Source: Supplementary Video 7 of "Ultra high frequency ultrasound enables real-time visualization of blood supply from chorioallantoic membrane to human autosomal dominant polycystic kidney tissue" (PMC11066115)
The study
The authors graft pieces of human kidney containing microcysts, from patients with autosomal dominant polycystic kidney disease, onto the chorioallantoic membrane (CAM) of fertilised chicken eggs, and use ultra high frequency ultrasound to ask how the graft is supplied.

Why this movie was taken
It is the day 6 recording (label "Day 6") in a daily series over 7 days after grafting. No drug, dye or contrast agent is mentioned for this imaging. Left: greyscale B-mode ultrasound (71 MHz, about 30 µm resolution), with saline placed on the CAM for imaging; brightness is echo strength, and moving speckle is attributed to nucleated chicken red cells. Right: "Virtual Angiography", the averaged absolute difference between successive frames, so brightness means change over time; it starts black inside a green box. Later, manual or semi-automatic annotations are overlaid: cyan lines for microvessels, red areas for larger CAM vessels. These are not stains. Right-hand scale: depth in mm. Clips were recorded for 6 s; playback timing is not stated.

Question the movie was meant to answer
Is there detectable blood flow in the graft and the CAM at this day, and where?

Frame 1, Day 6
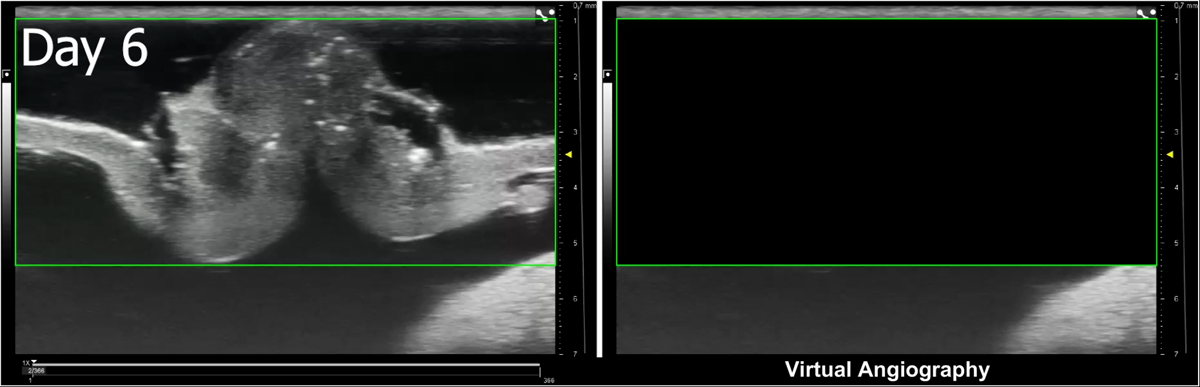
A piece of human polycystic kidney sits on a chick's respiratory organ, and the question is whether chick blood now runs through it. The CAM is fused chorion and allantois: a capillary plexus under the chorionic epithelium exchanges gas, fed and drained by larger vessels in the mesenchyme beneath. The graft brings tubules, stroma, microcysts and its own vessels, cut off from the patient's circulation. Diffusion typically sustains only a few hundred micrometres of tissue, so a graft this thick would need chick vessels to grow in or join the human ones.

At day 6, the echogenic CAM reaches the tissue mass from both sides and thickens where it meets it. The mass domes into the saline and bulges in two lobes toward the echo-poor space below, probably allantoic fluid, so the graft appears well seated in the membrane, though the exact border between human and chick tissue is unclear. Echo-free pockets near its shoulders could be cysts or saline trapped under tissue folds; small bright foci are strong reflectors of unknown identity.

Nucleated chick red cells should make perfused vessels flicker, but one frame cannot reveal that. The angiography map is blank because frame differences have not yet been displayed, so perfusion is still undetermined.

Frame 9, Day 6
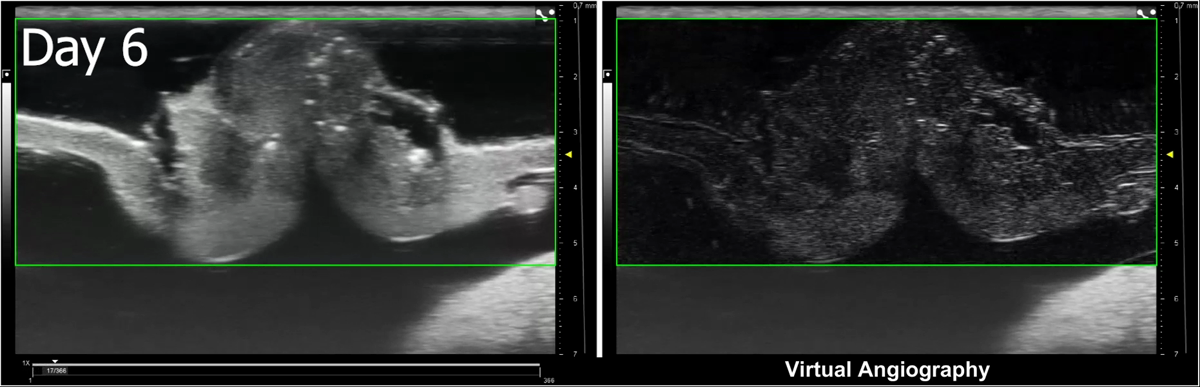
Something is moving throughout the mass, more in some regions than others, though this is not yet proof of blood flow. The frame counter advances 15 of 366, about a quarter of a second of the 6 s clip and probably only one or so chick heartbeats. The anatomy nearly holds still while the map gathers signal.

Both lower lobes fluctuate in a fine, diffuse grain, strongest in their deep parts. Echo strength alone does not explain this, because the brighter CAM approaching from the left changes mainly at its surfaces. Red cells passing through many small vessels could produce such a pattern, but whether those lobes are graft or thickened CAM is unresolved.

The CAM surfaces, lobe undersides and strong reflectors also light up, as expected if the whole tissue shifts slightly with the embryo's pulse or movement. The echo-free pockets stay dark, but fluid without scatterers would look dark whether still or moving. No discrete vessel stands out; averaging more frames should suppress random noise and help reveal sustained flow.

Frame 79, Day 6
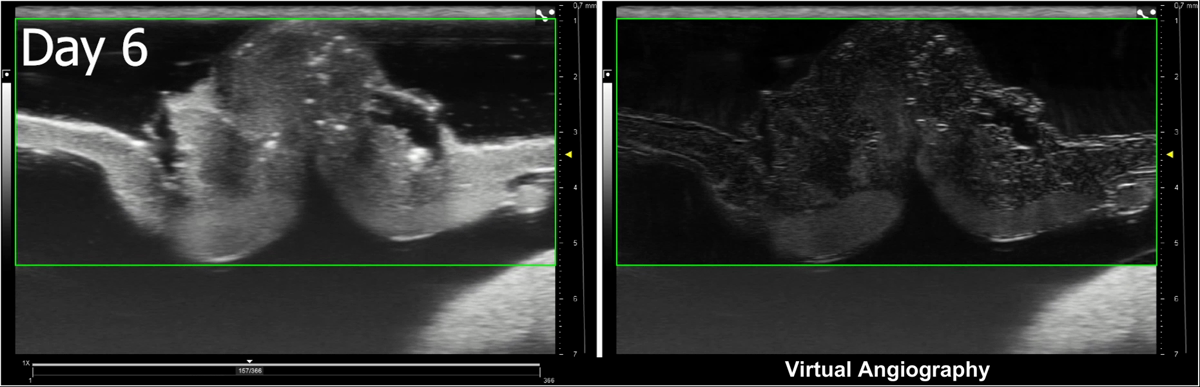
Blood is probably moving through a large, blood-filled compartment under the graft, while the tissue around it rocks with the chick's heartbeat. With roughly 2.5 s of the clip now averaged, the grain in the left lobe has smoothed into an even cap of signal with a sharp upper border. Its speckle is replaced within about 70 ms and does not return, as expected if nucleated red cells keep passing through a wide chick vessel or sinus cut obliquely. This weakens my earlier idea of many small vessels there. A thinner band along the right lobe's underside, continuing toward the adjoining CAM, behaves the same way.

Most of the graft and CAM behaves differently: its speckle shifts and then comes back about 3.5 times a second. That rhythm, near 213 per minute, lies within the heart rates reported for chick embryos in the second half of incubation [PMC6891743], so this coarse signal is largely pulsatile tissue motion. The soft, diffuse signal beside the central cleft mixes both behaviours, so flow may extend upward into the graft, though no branch connecting it to the cap can be traced.

At the end of the interval the large body below, probably embryo or yolk sac, begins to draw slightly away from the graft. Flow direction and supply remain unknown.

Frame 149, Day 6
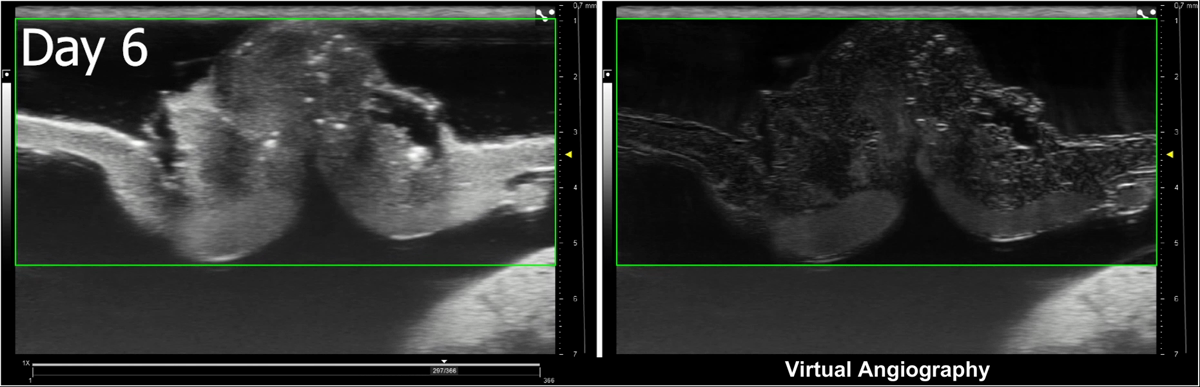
Blood probably keeps flowing beneath the graft throughout these further 2.3 s or so. The cap in the left lobe holds its even signal and sharp upper border as the average lengthens to nearly 5 s, as expected if red cells continually replace one another there; a brief twitch would fade with averaging. The band along the right lobe's underside has also become smoother and more distinct from the grainy tissue above, which strengthens the case for a second blood-filled channel continuing toward the CAM.

Below the CAM, the large echogenic body, probably the embryo or yolk sac, comes back toward the graft's side over about the first second, by roughly 0.1 mm, then nearly settles, exposing darker clefts inside it. The graft and CAM keep rocking with the heartbeat but barely follow this movement, so it cannot easily explain the cap.

The soft signal beside the cleft persists. Its speckle returns with each beat less completely than in the tissue around it, which favours some flow there on top of pulsatile motion. No feeding branch can yet be traced into it.

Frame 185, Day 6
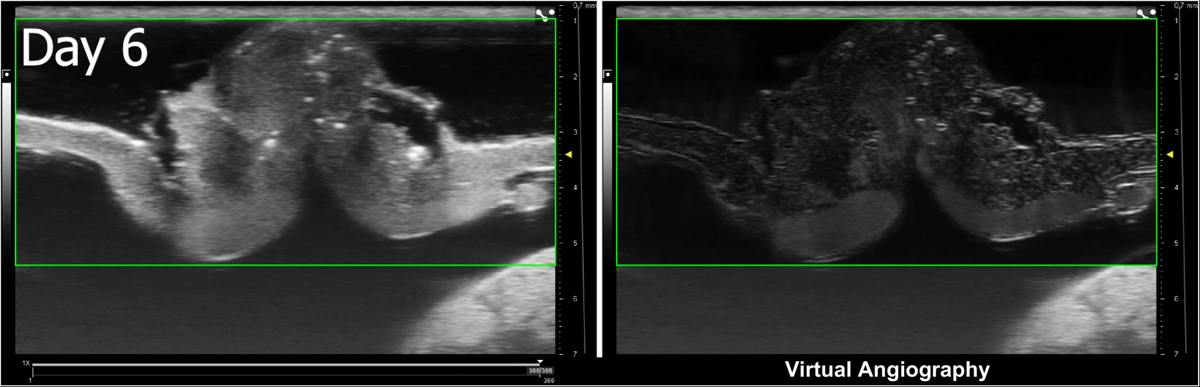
Blood flow beneath the graft probably lasts for the whole 6 s recording, because this final 1.1 s leaves the left cap and the band under the right lobe evenly bright on the map and sharply set off from the tissue above. Where that band nears the CAM, the mean echo wavers by only about 2%, partly with the heartbeat, just as it did earlier; it does not build up. Passing nucleated red cells could do this, but the lobe itself also rises and falls by some 30 to 40 µm with each beat.

The rounded structure beside the dark cleft in that CAM has bright rims, which move with the pulse, around a small core of even signal. The core's speckle is replaced without returning at each beat, as in the two large vessels, so it is probably a small chick vessel cut across. The large body below stays almost settled.

Within the graft, the soft signal beside the cleft endures, so perfusion there is likely. No feeding branch is resolved, and the darker regions could still carry flow too slow or sparse to stand out.

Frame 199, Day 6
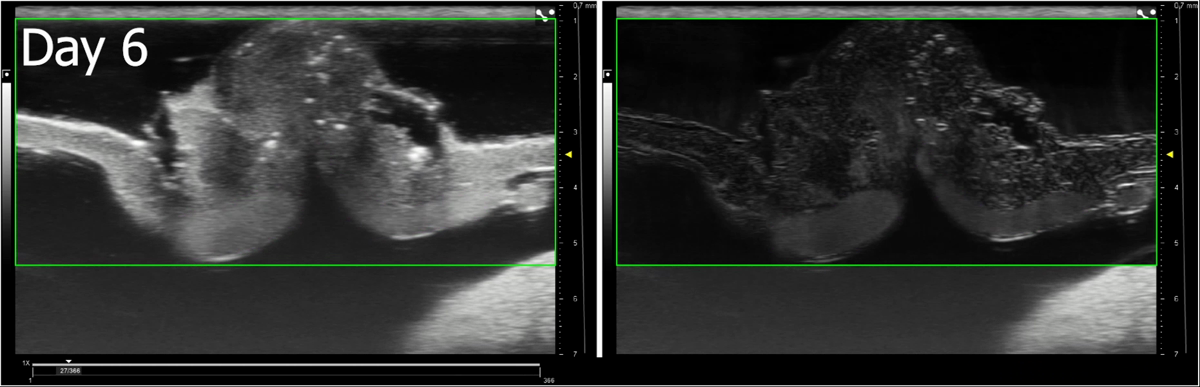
Large chick vessels, not the graft's own small ones, most likely carry the blood beneath the mass: the authors outline the left cap and the right band as CAM vessels, matching the areas of steady speckle change. This is their reading of the same recording rather than independent proof. The clip has restarted and the map is not rebuilding, so the large body's return to its starting position is replay.

The left vessel is about a millimetre deep, which suits a wide collecting vein or a trunk cut obliquely. The right one extends further than I described: from beside the CAM it follows the lobe's underside, then narrows as it climbs the cleft wall toward the graft. That path could bring blood in or drain it, but direction is unknown and no junction with human vessels is visible.

The soft signal within the graft lies outside both outlines, so any flow there would be in smaller vessels, still unconfirmed.

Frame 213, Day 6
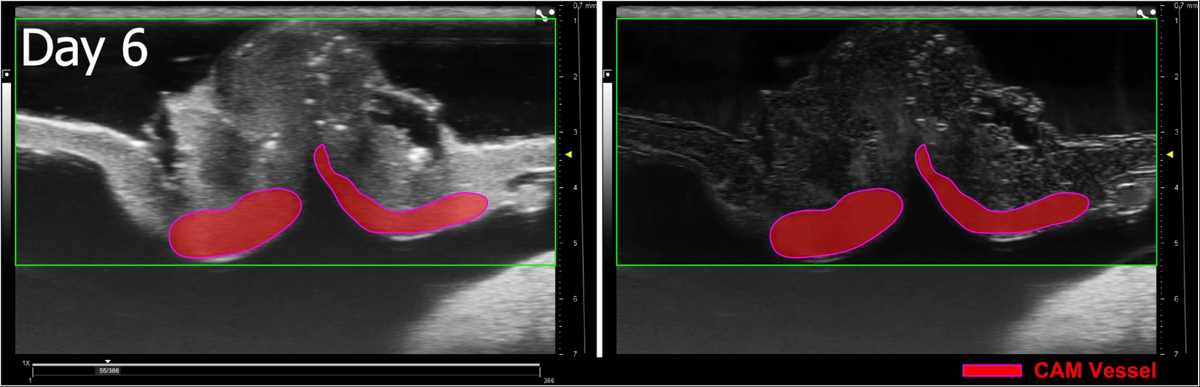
The beating chick circulation probably supplies both large vessels, while the tissue beside them rocks slightly with each beat. The recording is replaying about half a second over the finished map, so the unchanged signal adds no new evidence of flow. The authors' CAM-vessel outlines reappear over the same two areas.

In the CAM beyond the far end of the right channel, a slit-like dark cleft lies directly above the rounded, echogenic profile, and both stay in place. They are neighbouring structures: the cleft is probably a fluid-filled fold, and the profile's even core within a bright rim still suits a small vessel in cross-section. The outlined channel stops short of it, and the authors do not mark it.

Across the cleft from the right channel's narrow tip, the soft signal in the graft still has no outline. Chick flow is therefore close to the graft, but a connection into it is not shown.

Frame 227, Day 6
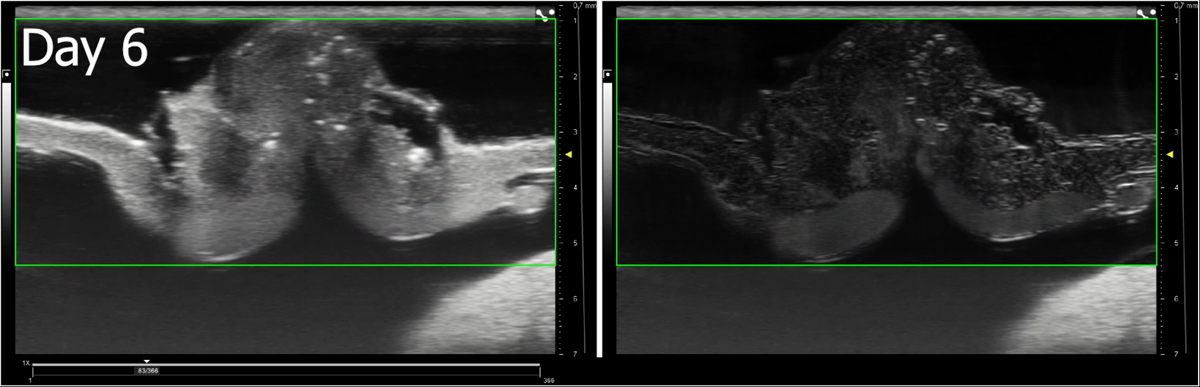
Chick blood probably keeps flowing through the two large vessels, with no visible change in the circulation over this half second of replay. With the outlines removed, the finished map shows that each enclosed a smooth, even signal, as expected of lumens in which red cells continually replace one another. The right channel's signal really does taper up the cleft wall toward the graft, so the authors' narrow tip follows recorded change. The echo-poor cleft stays dark and separates the two vessels, so they do not join in this plane beneath the graft, although they could connect through it or outside the plane.

In the adjoining CAM, the dark cleft and the rounded profile beneath it are unchanged in both panels, as a fixed anatomy and a finished map should be.

The soft signal inside the graft remains, still without a traceable feeding branch.

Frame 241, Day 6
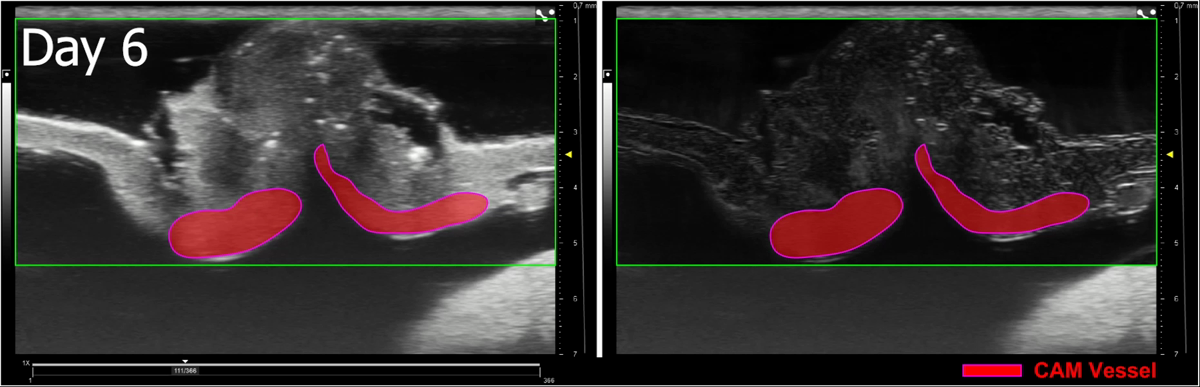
The two chick vessels show no visible change in flow: their smooth, even signal holds through another half second of replay over the finished map, and the echo-poor cleft still separates them. The authors' CAM-vessel outlines then return over the same two areas, which repeats their interpretation without adding evidence.

In the adjoining CAM, beyond the right vessel, the cleft and the rounded profile below it again keep their shape and position apart from slight rocking with the heartbeat. Nothing there suggests a fold opening or closing with embryo movement.

The soft signal within the graft persists outside both outlines. Chick blood runs close beneath the human tissue, but its entry is still not shown.

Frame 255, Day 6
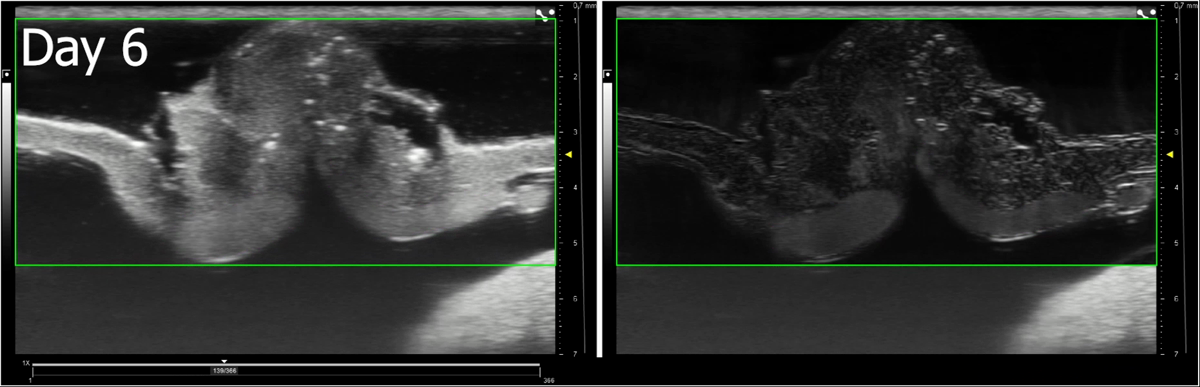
The two chick vessels keep the same smooth signal, with no visible change in flow over this further half second of replay. Once the authors' outlines are removed, a thin dark line along part of the left vessel's upper border separates its even signal from the grainier tissue above. That line could be vessel wall or stroma that hardly moves, so no opening into the graft shows here. The right channel's signal pinches and dims partway up the cleft wall, so its upper tip may run partly out of plane or be a separate small vessel. The speckle in that tip is replaced as quickly as in the rest of the channel, so it does seem to carry blood.

In the adjoining CAM, the cleft and rounded profile are unchanged. At the very end of the interval, the large body below starts to draw away from the graft, as it did at this point in the first pass.

The soft signal within the graft persists, still unconnected to either vessel in this plane.

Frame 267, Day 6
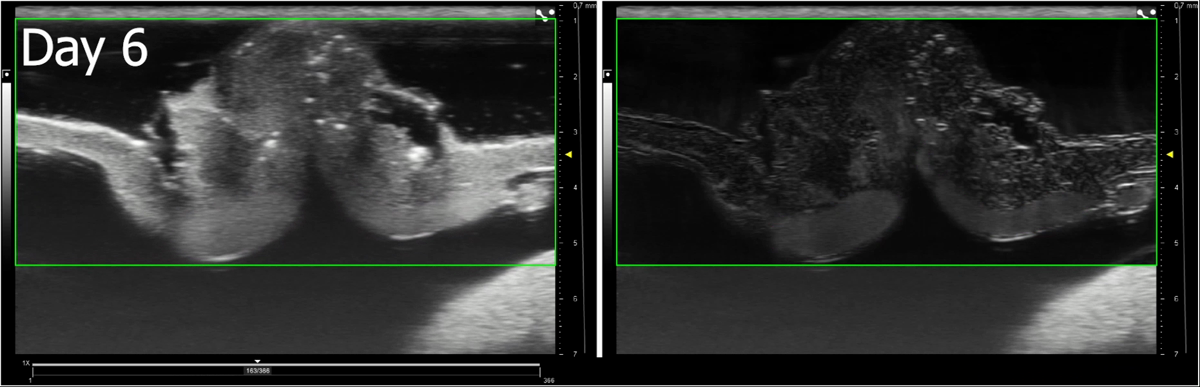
The chick circulation shows no visible change over about 0.4 s of replay, and the finished map adds no new evidence of flow. The embryo provides the one clear movement: the large body below draws away from the graft, its sloping flank retreating by about 0.1 mm while its echo texture smears. This is the start of the movement seen in the first pass, replayed. The graft and CAM do not follow it.

In the right vessel, near where it meets the CAM, echoes waver slightly and end no brighter than they began. Nucleated red cells passing could do this, but so could the small pulsatile movement of the lobe.

In the adjoining CAM, the dark cleft above the rounded echogenic profile stays put. The profile's even core still suits a small vessel cut across. The graft's soft signal still has no visible link to either vessel.

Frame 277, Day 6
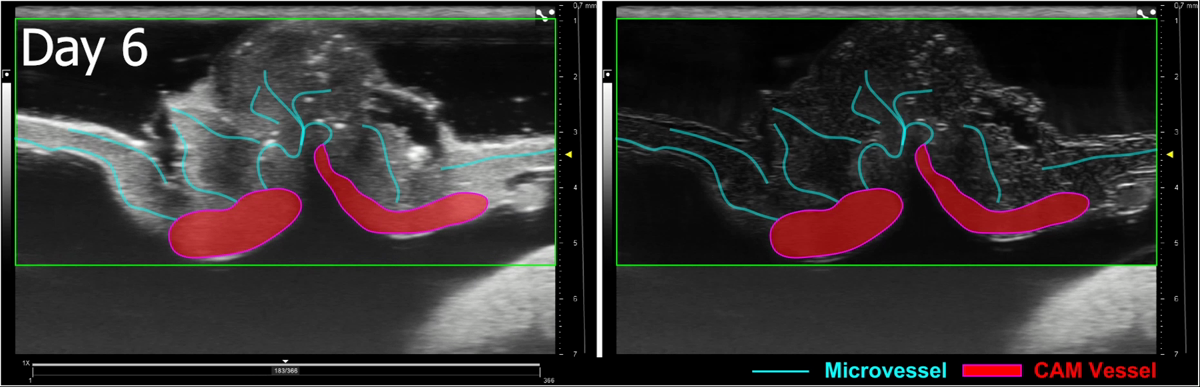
Chick blood probably reaches the graft's interior through small vessels: the authors now trace microvessels from both large CAM vessels into the tissue. One rises from the left vessel beside the cleft, another loops from the right vessel's tip, and they meet at a shared trunk that branches toward the dome. This hub lies in the persistent soft signal, which supports reading that signal as flow. Other traces run from the left vessel into its lobe and the adjoining CAM, and one descends through the right lobe and stops just short of the right vessel.

The tracing revises my view that the two vessels do not join in this plane. If it is right, one could feed the graft and the other drain it, though direction is unknown. It remains an interpretation, since the unchanged map beneath shows diffuse signal rather than continuous lumens. Traces that end freely may leave the plane, and whether these vessels are chick ingrowth or reconnected human ones is unresolved. Below, the large body swings back toward the graft, replaying its first-pass movement.

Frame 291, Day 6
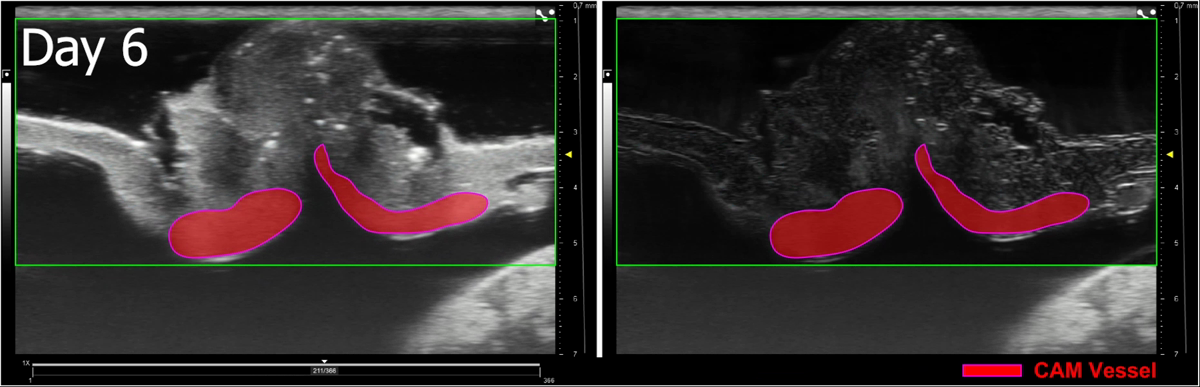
Embryo movement, rather than any new blood flow, is the physiological change here: over about half a second of replay, the large body below the CAM, probably embryo or yolk sac, completes its return toward the graft's side and exposes darker clefts inside it, mostly midway, then nearly settles. This is the same movement I described in the first pass, so it is not a second one. The graft and CAM again do not follow it, probably because the fluid between them transmits little of it.

The authors' microvessel traces vanish at the end while both CAM-vessel outlines stay. Beneath the former hub, the graft's signal is a soft, broad streak rising beside the cleft, without distinct walls or branches. In the recording its echoes fluctuate irregularly about half as much again as equally bright tissue elsewhere in the graft, which points to flow through several small, overlapping vessels, with pulsatile tissue motion added. The traces through the right lobe and its adjoining CAM cross mostly coarse grain whose speckle returns with each heartbeat, so perfusion there is less secure. Chick blood reaching the graft interior remains likely, with the exact branching still inferred.

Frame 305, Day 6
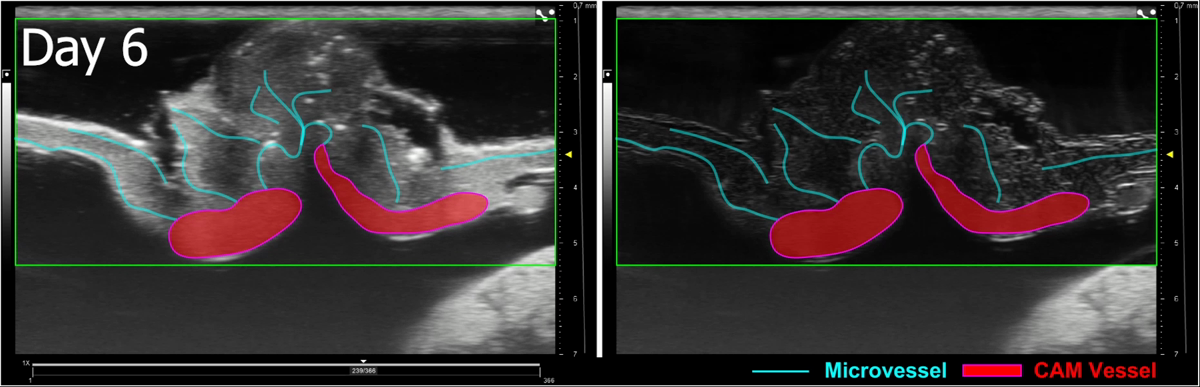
Chick blood flow shows no visible change over this further half second of replay: the graft, both CAM vessels and the large body below hold nearly still over the finished map. The authors' microvessel traces return at the end along the same paths, repeating their interpretation rather than adding evidence.

Just before they return, the soft signal in the graft can be seen starting above the left vessel's inner shoulder, where the trace to the hub rises, which makes this the best-supported entry route. I should temper the right-lobe link: its trace stops just short of the right vessel, so that junction is inferred.

The highest trace ends roughly 0.7 mm below the dome's surface, too far for diffusion from it alone to supply. The outer graft may rely on capillaries finer than the roughly 30 µm resolution or on surface oxygen, or may be poorly perfused; these frames cannot tell.

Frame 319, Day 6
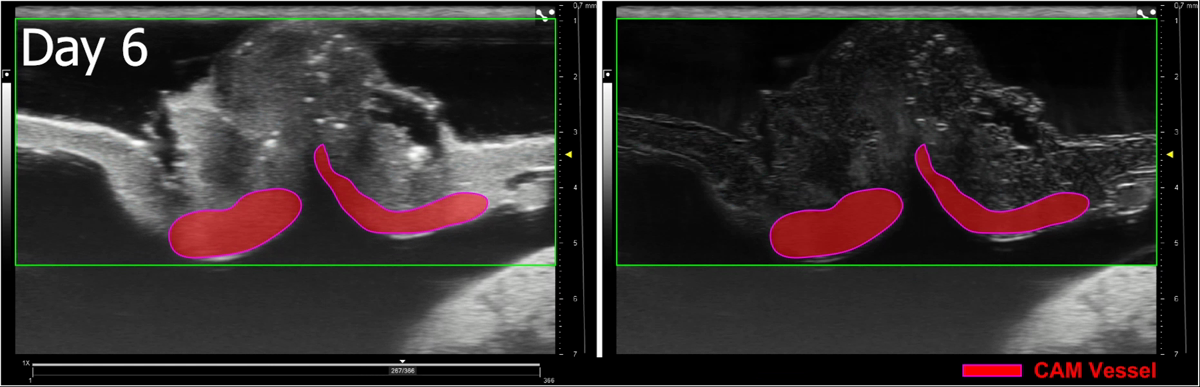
Chick blood flow shows no visible change over this further half second or so of replay: the graft, both CAM vessels and the large body below hold nearly still, and the finished map adds no new measurement. The authors' microvessel traces stay put until the end, then vanish, leaving the CAM-vessel outlines.

The soft signal above the left vessel's inner shoulder shows beside the entry trace and remains once it is gone, so the overlay did not create it. It spans roughly 0.3 to 0.4 mm, much wider than the drawn line, so the trace probably marks a route rather than a vessel's calibre. Several small vessels entering together could blur into such a patch, although slight tissue motion could contribute.

The left lobe's other traces leave only faint, broken signal, some possibly overlay residue, so flow along them is less secure. Perfusion near the inner shoulder remains likely; its direction and whether human vessels carry it remain unknown.

